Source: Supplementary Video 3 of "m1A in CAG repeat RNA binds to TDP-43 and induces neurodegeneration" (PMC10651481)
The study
The authors ask whether N1-methyladenosine (m1A), a methylated form of adenosine, in CAG repeat RNA affects the RNA-binding protein TDP-43, using cells, animals and purified components.

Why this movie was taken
It belongs to a set of four (Videos 1–4) comparing droplets of recombinant TDP-43–eGFP without RNA or with synthetic (CAG)7 RNA carrying 0, 1 or 3 m1A residues. The shared caption does not say which condition is which; from the order in the text this is probably RNA with 1 m1A, but that is inferred. There are no cells: protein (50 µM) is imaged on a coverslip by confocal microscopy. The general droplet assay uses buffer with 10% dextran as a crowding agent and a 100× oil objective. Green is eGFP fluorescence, reporting TDP-43. Single panel; no clock, label or scale bar is visible in the frames supplied, and the frame interval is not given.

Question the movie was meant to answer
How do TDP-43 droplets behave over time in this condition, including when they come close to or touch one another?

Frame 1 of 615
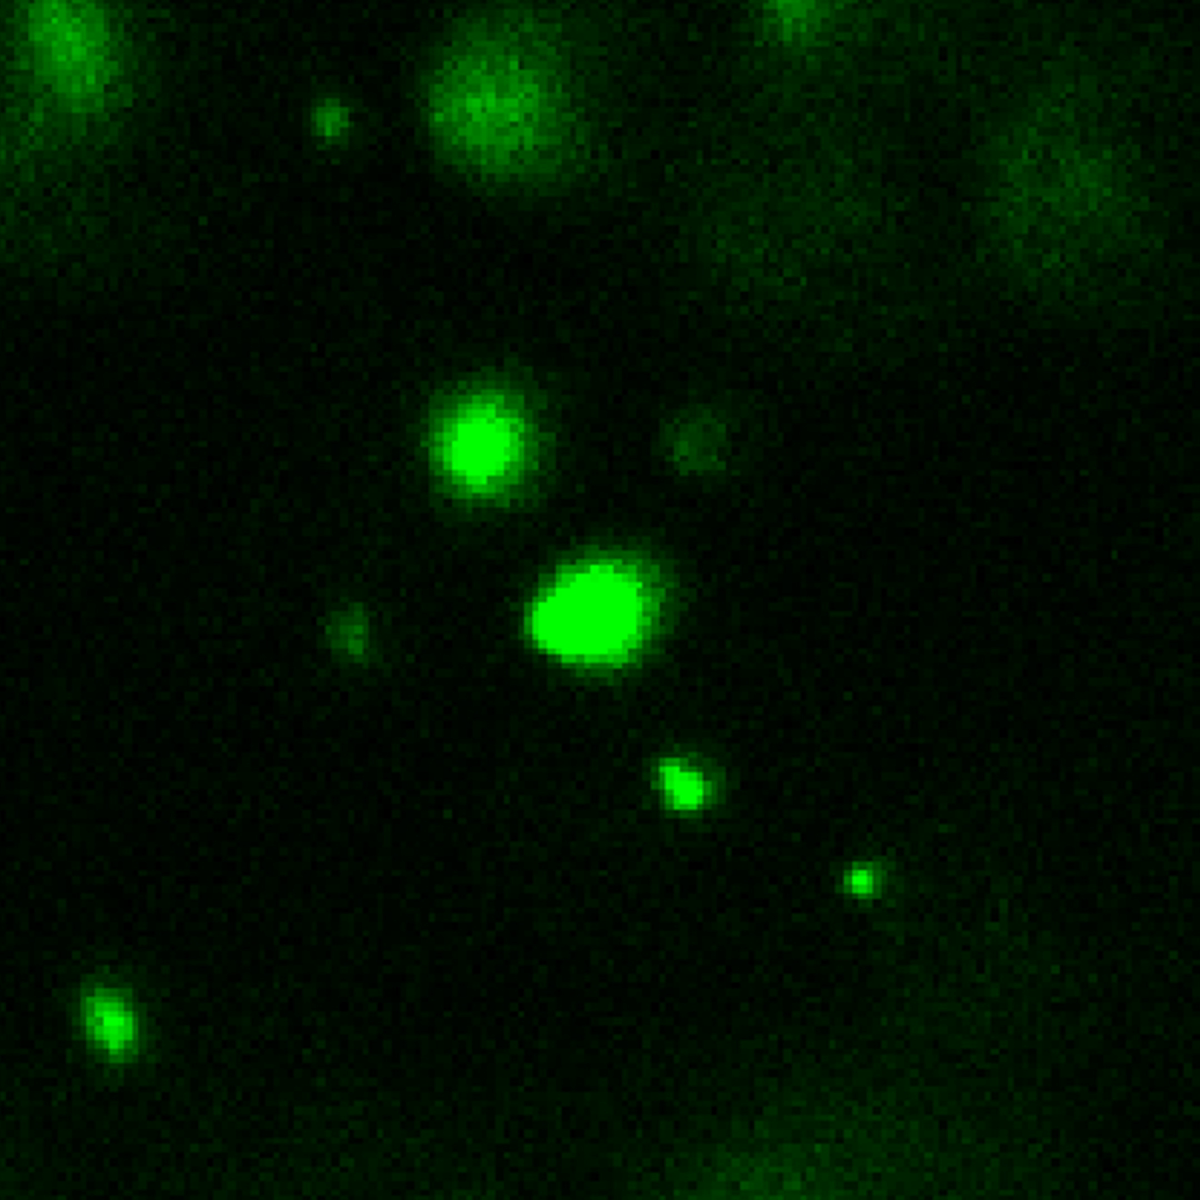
Purified TDP-43–eGFP has already separated into a protein-rich dense phase and a much poorer surrounding solution, seen as bright bodies on a nearly dark background. TDP-43 is known from other work to condense through weak, multivalent contacts of its disordered C-terminal domain, helped by self-association of its N-terminal domain, while two RRM domains bind RNA; dextran favours condensation by crowding. The (CAG)7 RNA is unlabelled, so eGFP cannot show where it sits, and one m1A per RNA is only the probable condition. That methyl group blocks adenosine's Watson–Crick face and adds positive charge, so it could change how the RNA pairs or meets TDP-43, and thereby the contacts holding the droplet together.

Contact between droplets is the test: a liquid lets surface tension merge two into one sphere, whereas a gel-like network would stick without rounding up, or relax slowly.

At this moment the condensates range from small specks to two large bodies lying close but separate. One of these is nearly round; the larger is slightly elongated, perhaps from a recent merger, slow relaxation or movement during the scan. Hazy bodies nearby are probably droplets outside the focal plane, still suspended. One frame cannot tell liquid from gel.

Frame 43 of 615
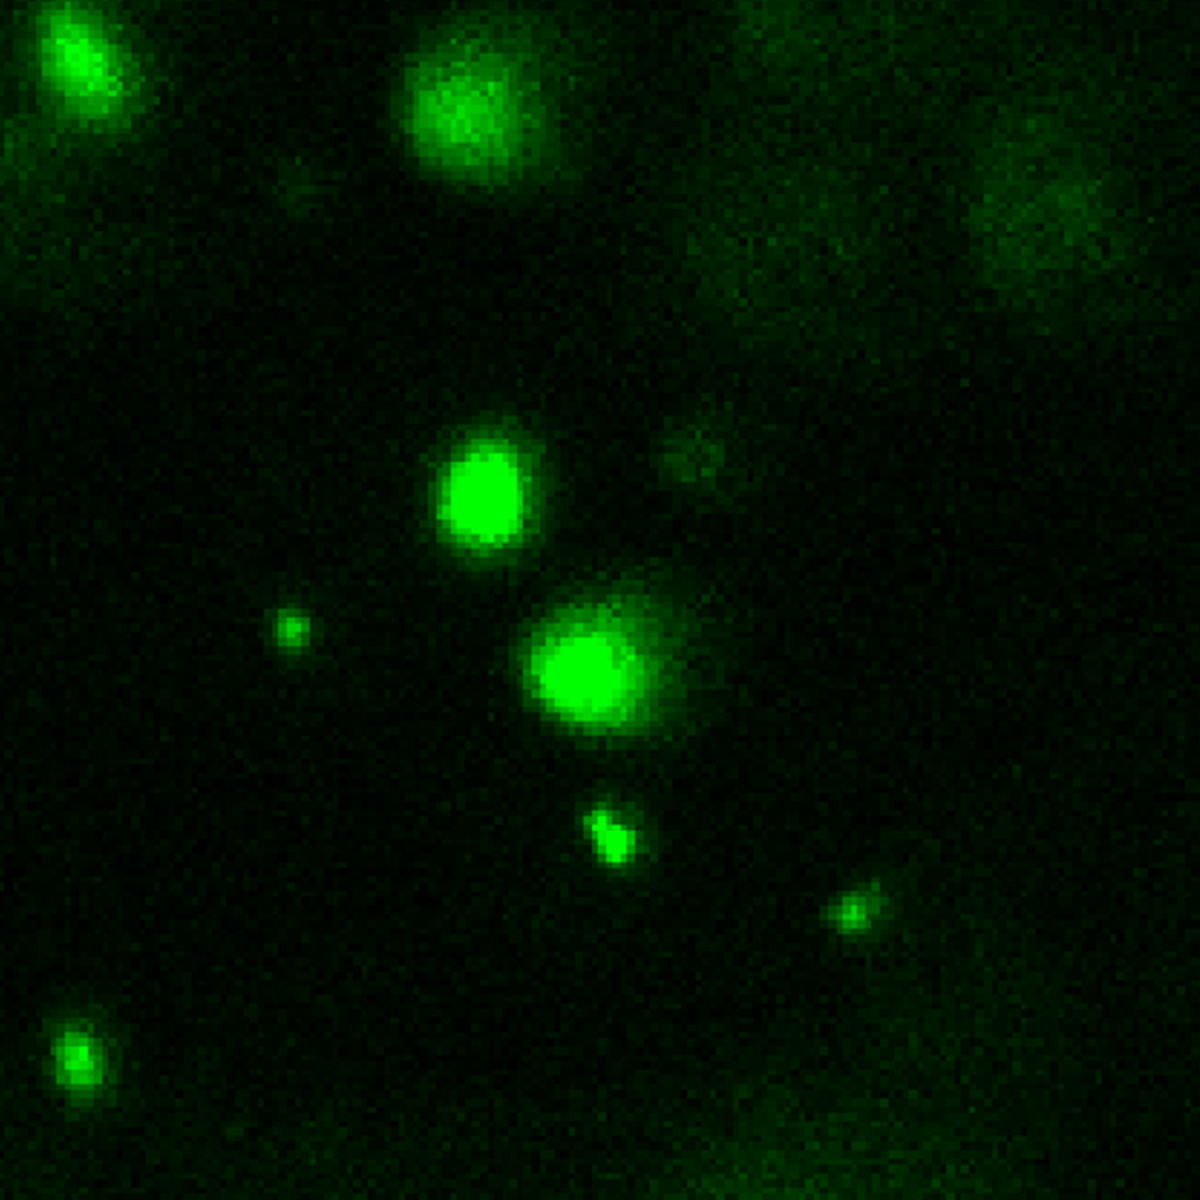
The TDP-43 condensates are moving freely in the fluid but have not fused, so their liquidity is still untested. The two large bodies shift together in the same direction and keep the same gap. The smaller ones follow their own paths: the small body beside the larger droplet swings sideways beneath it without touching. This pattern probably combines slow flow or settling with Brownian motion, which moves small droplets more, and it argues against firm attachment to the coverslip.

Some droplets also change height. The larger body dims and gains a lopsided halo while one hazy neighbour sharpens, which fits movement through the focal plane better than gain or loss of protein. Its bright core looks rounder, but defocus prevents me from calling that relaxation.

The small body beneath it changes outline and orientation, at times looking two-lobed. It could be a tumbling pair of stuck, unmerged droplets, which would hint at slow fusion, but motion during scanning could produce the same shapes.

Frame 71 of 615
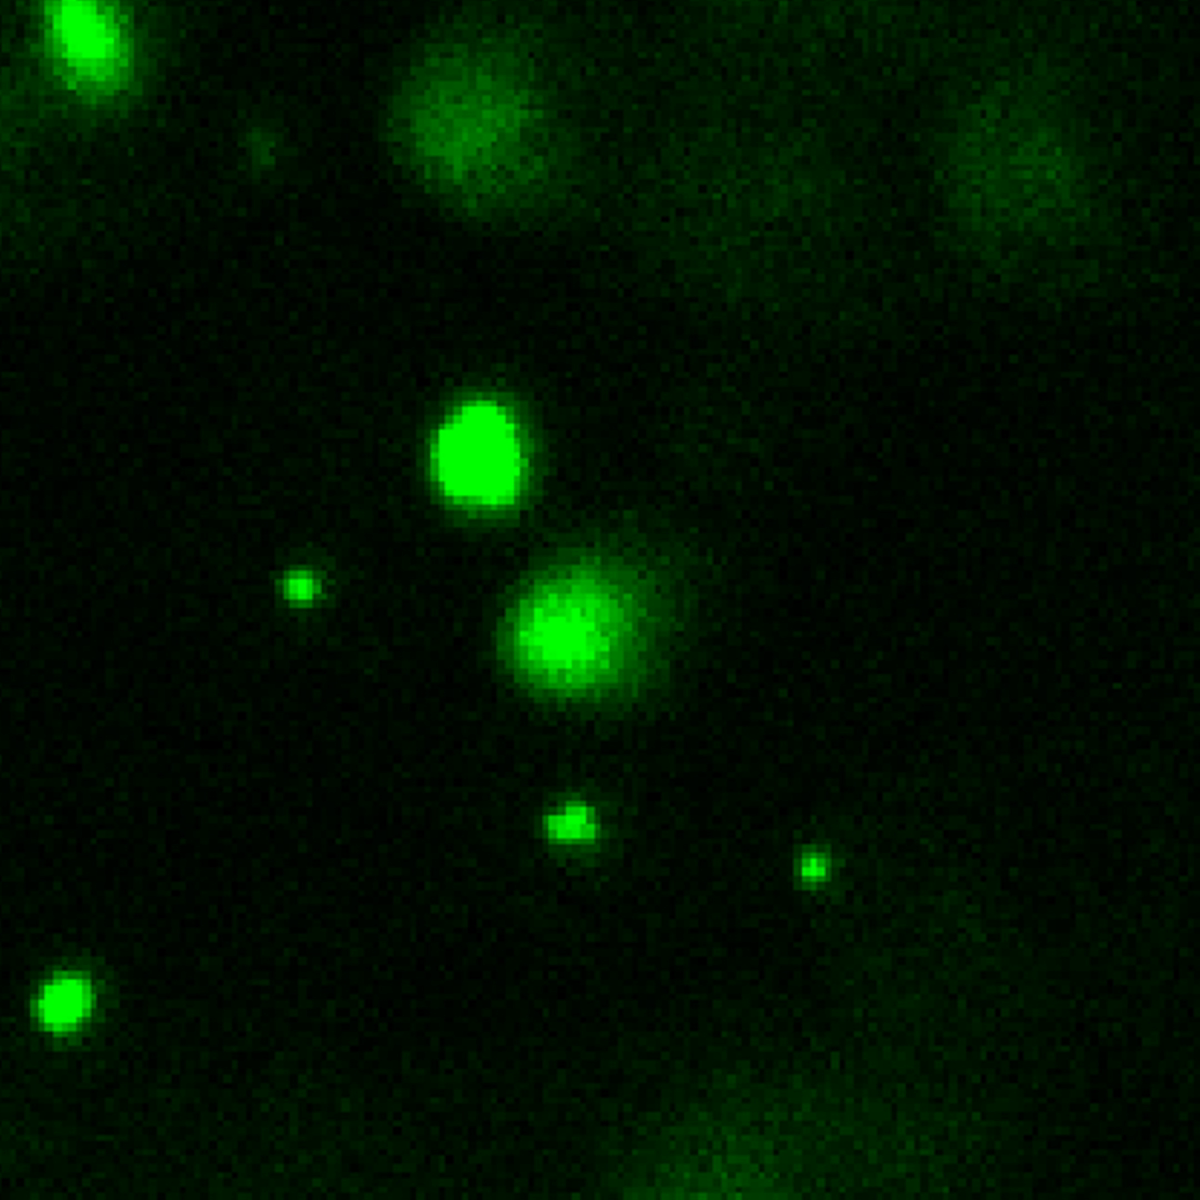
The TDP-43 condensates are still being carried along together and none has fused, so surface tension has had no contact to act on. Nearly all in-focus droplets shift the same way, large and small alike, which points to fluid flow or stage drift. The small ones add sideways steps of their own, as expected from Brownian motion. The two large droplets may be slightly nearer each other, but solution still separates them.

Droplet heights keep changing. The larger droplet and the hazy one that had sharpened earlier both blur and dim, while the other large droplet and a distant small one grow crisper and brighter. Droplets at different depths crossing the focal plane, through settling or focus drift, explain these opposite changes better than protein exchange.

The small body nearest the larger droplet goes from two-lobed to oval to irregular. Because it does not round up steadily, this looks more like tumbling or scan distortion than fusion.

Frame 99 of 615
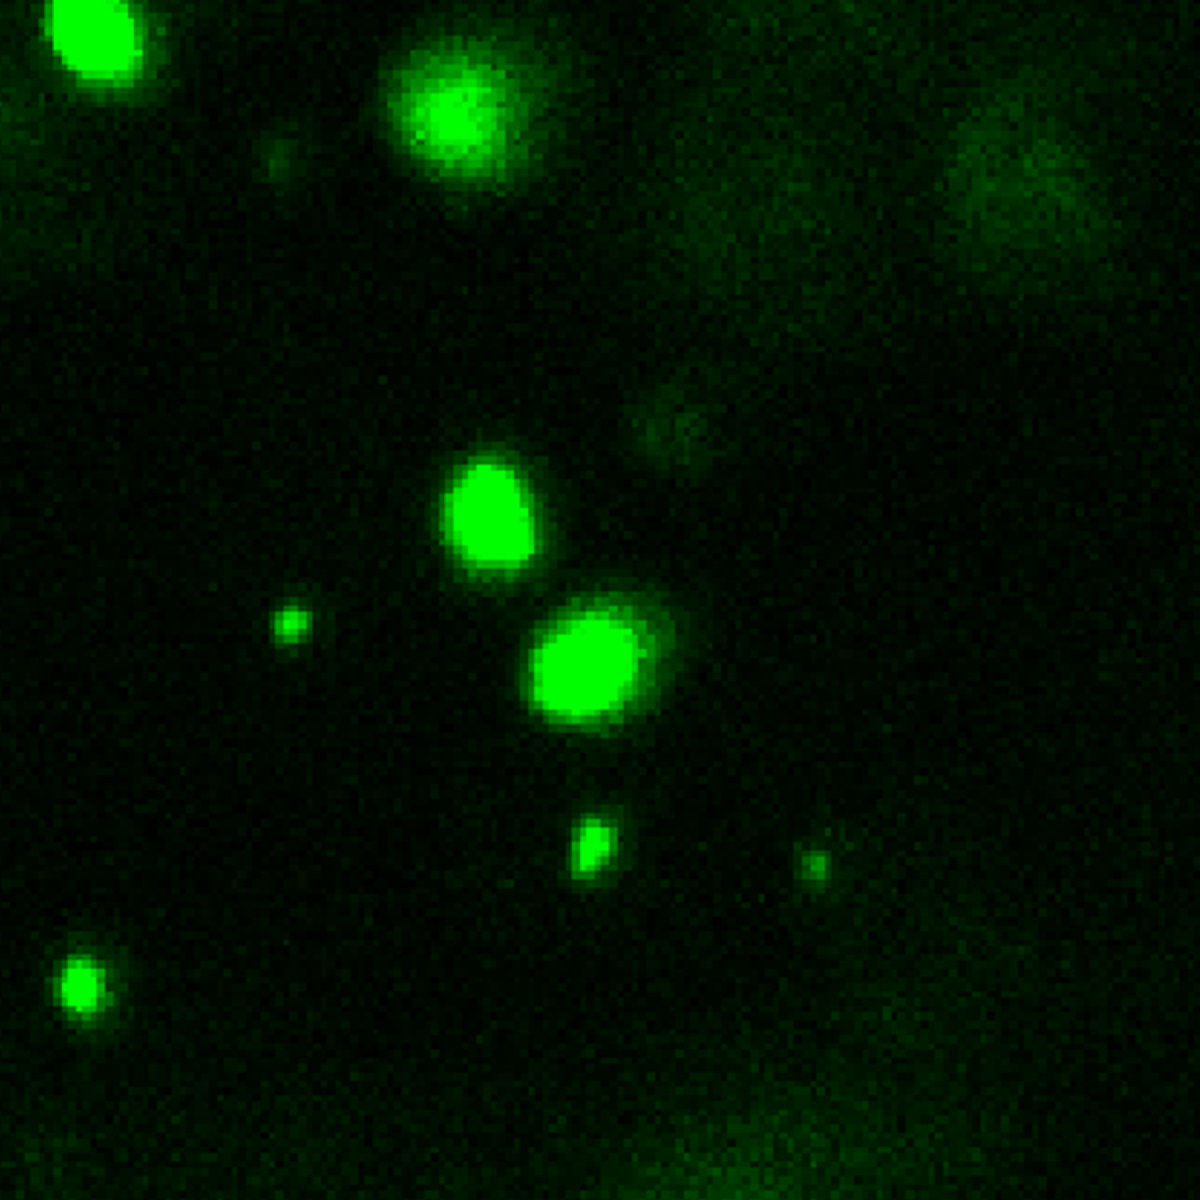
The two large TDP-43 condensates have moved closer together, mostly in the second half of the interval, but a thin layer of solution still separates them and fusion has not begun. In that half most in-focus droplets shift the same way, the two large ones included, so drift or flow carries the field; the upper droplet simply travels farthest and catches up with its partner. That extra step closes their centre spacing by about a tenth. Brownian motion or local flow would supply it; nothing here shows attraction.

The larger droplet brightens and sharpens, and so does the hazy droplet farther off, while a distant small one fades. Moving through focus still explains this best. Back in focus, the larger droplet is elongated again, so its rounder core earlier was indeed defocus rather than relaxation. The upper droplet looks egg-shaped before any contact, and has been elongated the same way for several images, so a depth effect or a body not yet fully round fits better than random motion during the scan.

The small body beneath becomes clearly two-lobed, then a single elongated shape in a new orientation. That revives the possibility of a tumbling, unmerged pair, but does not prove it.

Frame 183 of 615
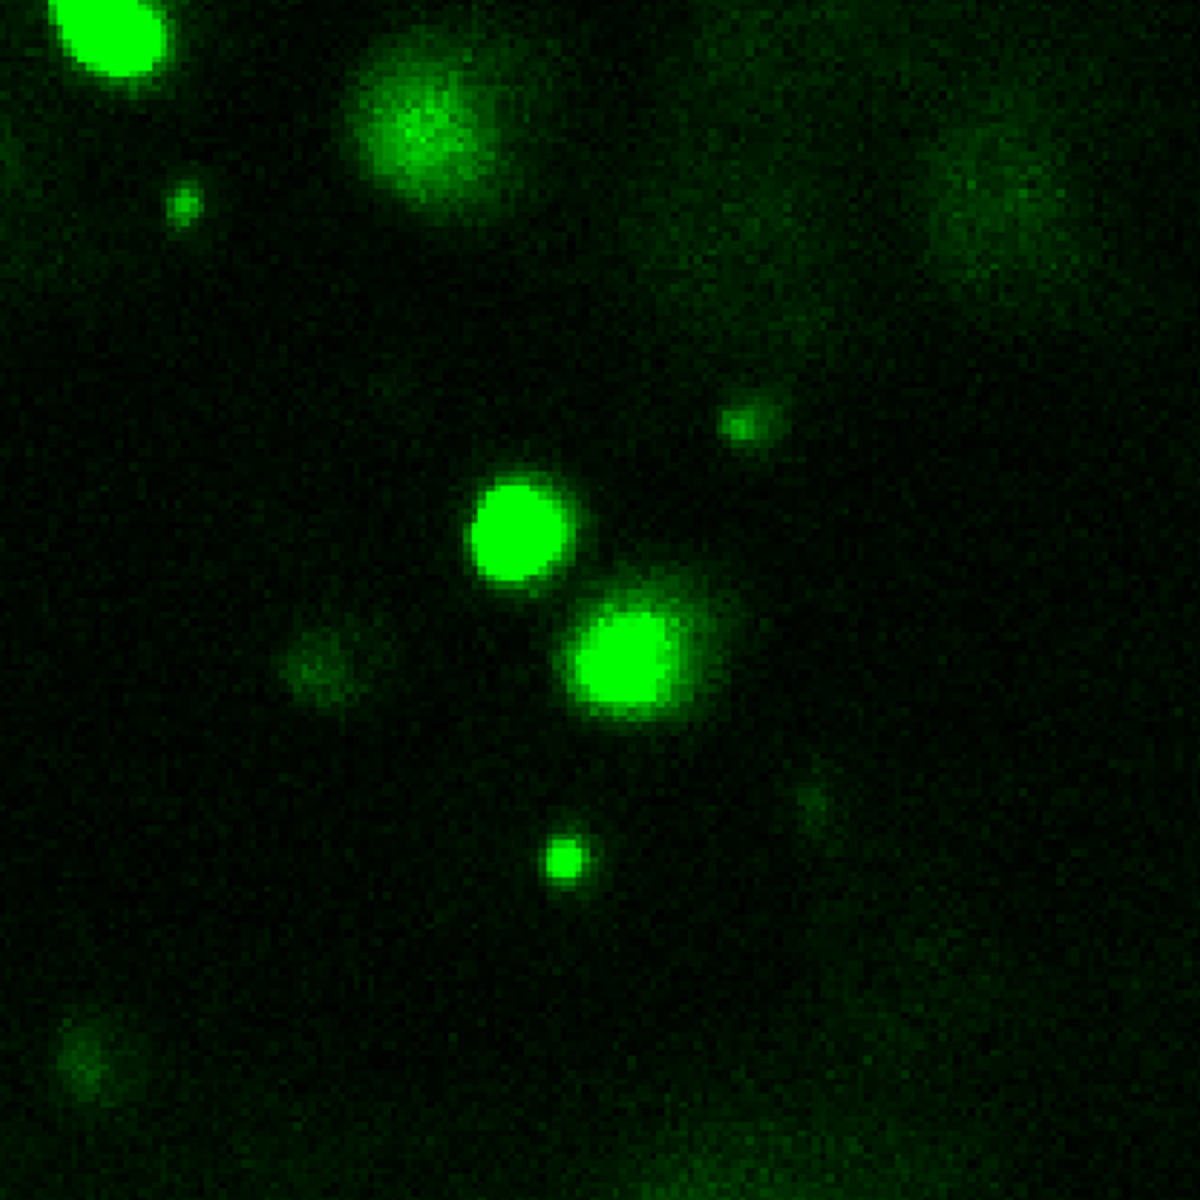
The two large TDP-43 condensates remain separate after this long spell as close neighbours, so surface tension still has no shared interface to act on. Their spacing widens and narrows rather than closing steadily, and is tightest at the end. That is what Brownian motion or local flow would give, and it weakens any case for a sustained pull. The larger one stays haloed, so the pair may also sit at different heights, making the true gap wider than it looks.

The upper droplet stays elongated along much the same direction for most of the spell, with a flat side at times, and ends nearly round. Such a lasting shape does not look like random motion during scanning. Slow relaxation could give the final rounding, but the droplet was also nearly round at the start and became egg-shaped without contact, so changing depth, or the slow turning of a slightly uneven body, explains both directions better.

The small body beneath fades, then returns compact and almost round. A tumbling pair now seems less likely, though one that merged out of focus, or is seen end-on, would look the same.

Small droplets elsewhere fade while others sharpen, which fits drift through focus rather than bleaching or dissolution.

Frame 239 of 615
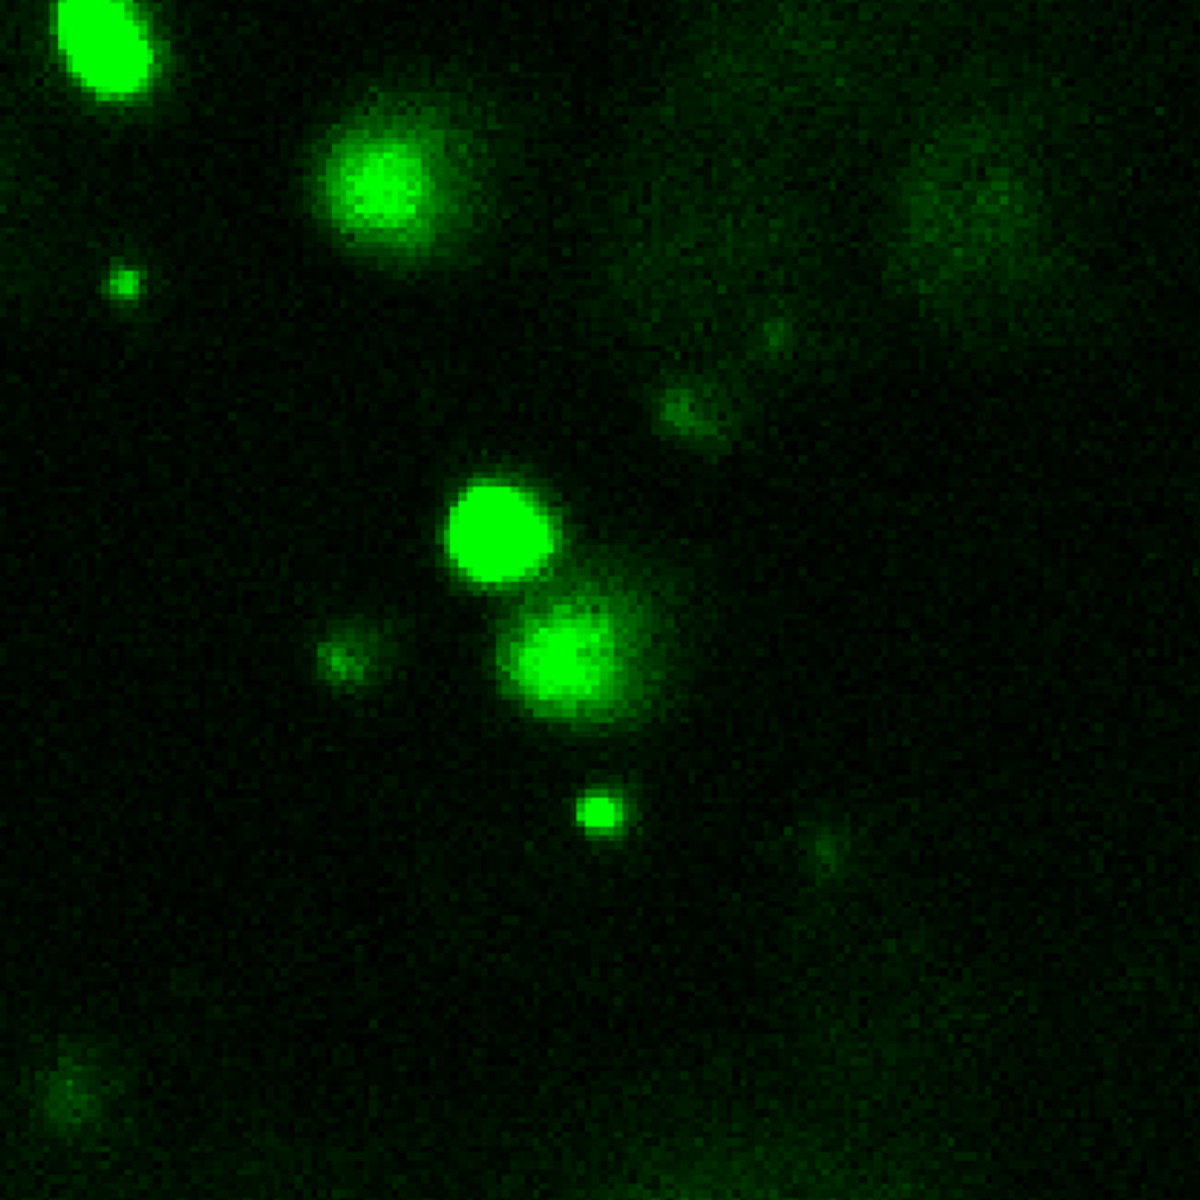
The two large TDP-43 condensates now nearly overlap in projection but still have not fused: the larger one's blurred halo reaches the upper droplet's edge, with no bright neck joining their cores. Their spacing narrows, widens and narrows again, as expected from Brownian motion or local flow. The larger droplet dims and blurs while its partner stays crisp, so they probably sit at different heights and have little or no contact. The lack of fusion therefore cannot yet be read as gel-like behaviour.

The hazy droplet farther off sharpens as the larger one blurs. Either these droplets change height independently, or a small shift of focus brings one nearer the focal plane while taking the other away; both place them at different depths.

The small body beneath the pair stretches along one direction, then another, and ends compact again. This weakens my earlier idea that it had merged out of focus; tumbling or scan distortion remains possible. The upper droplet also briefly gains a blunt corner and loses it, without visible fusion, which favours an imaging effect or a turn of the body over a merger.

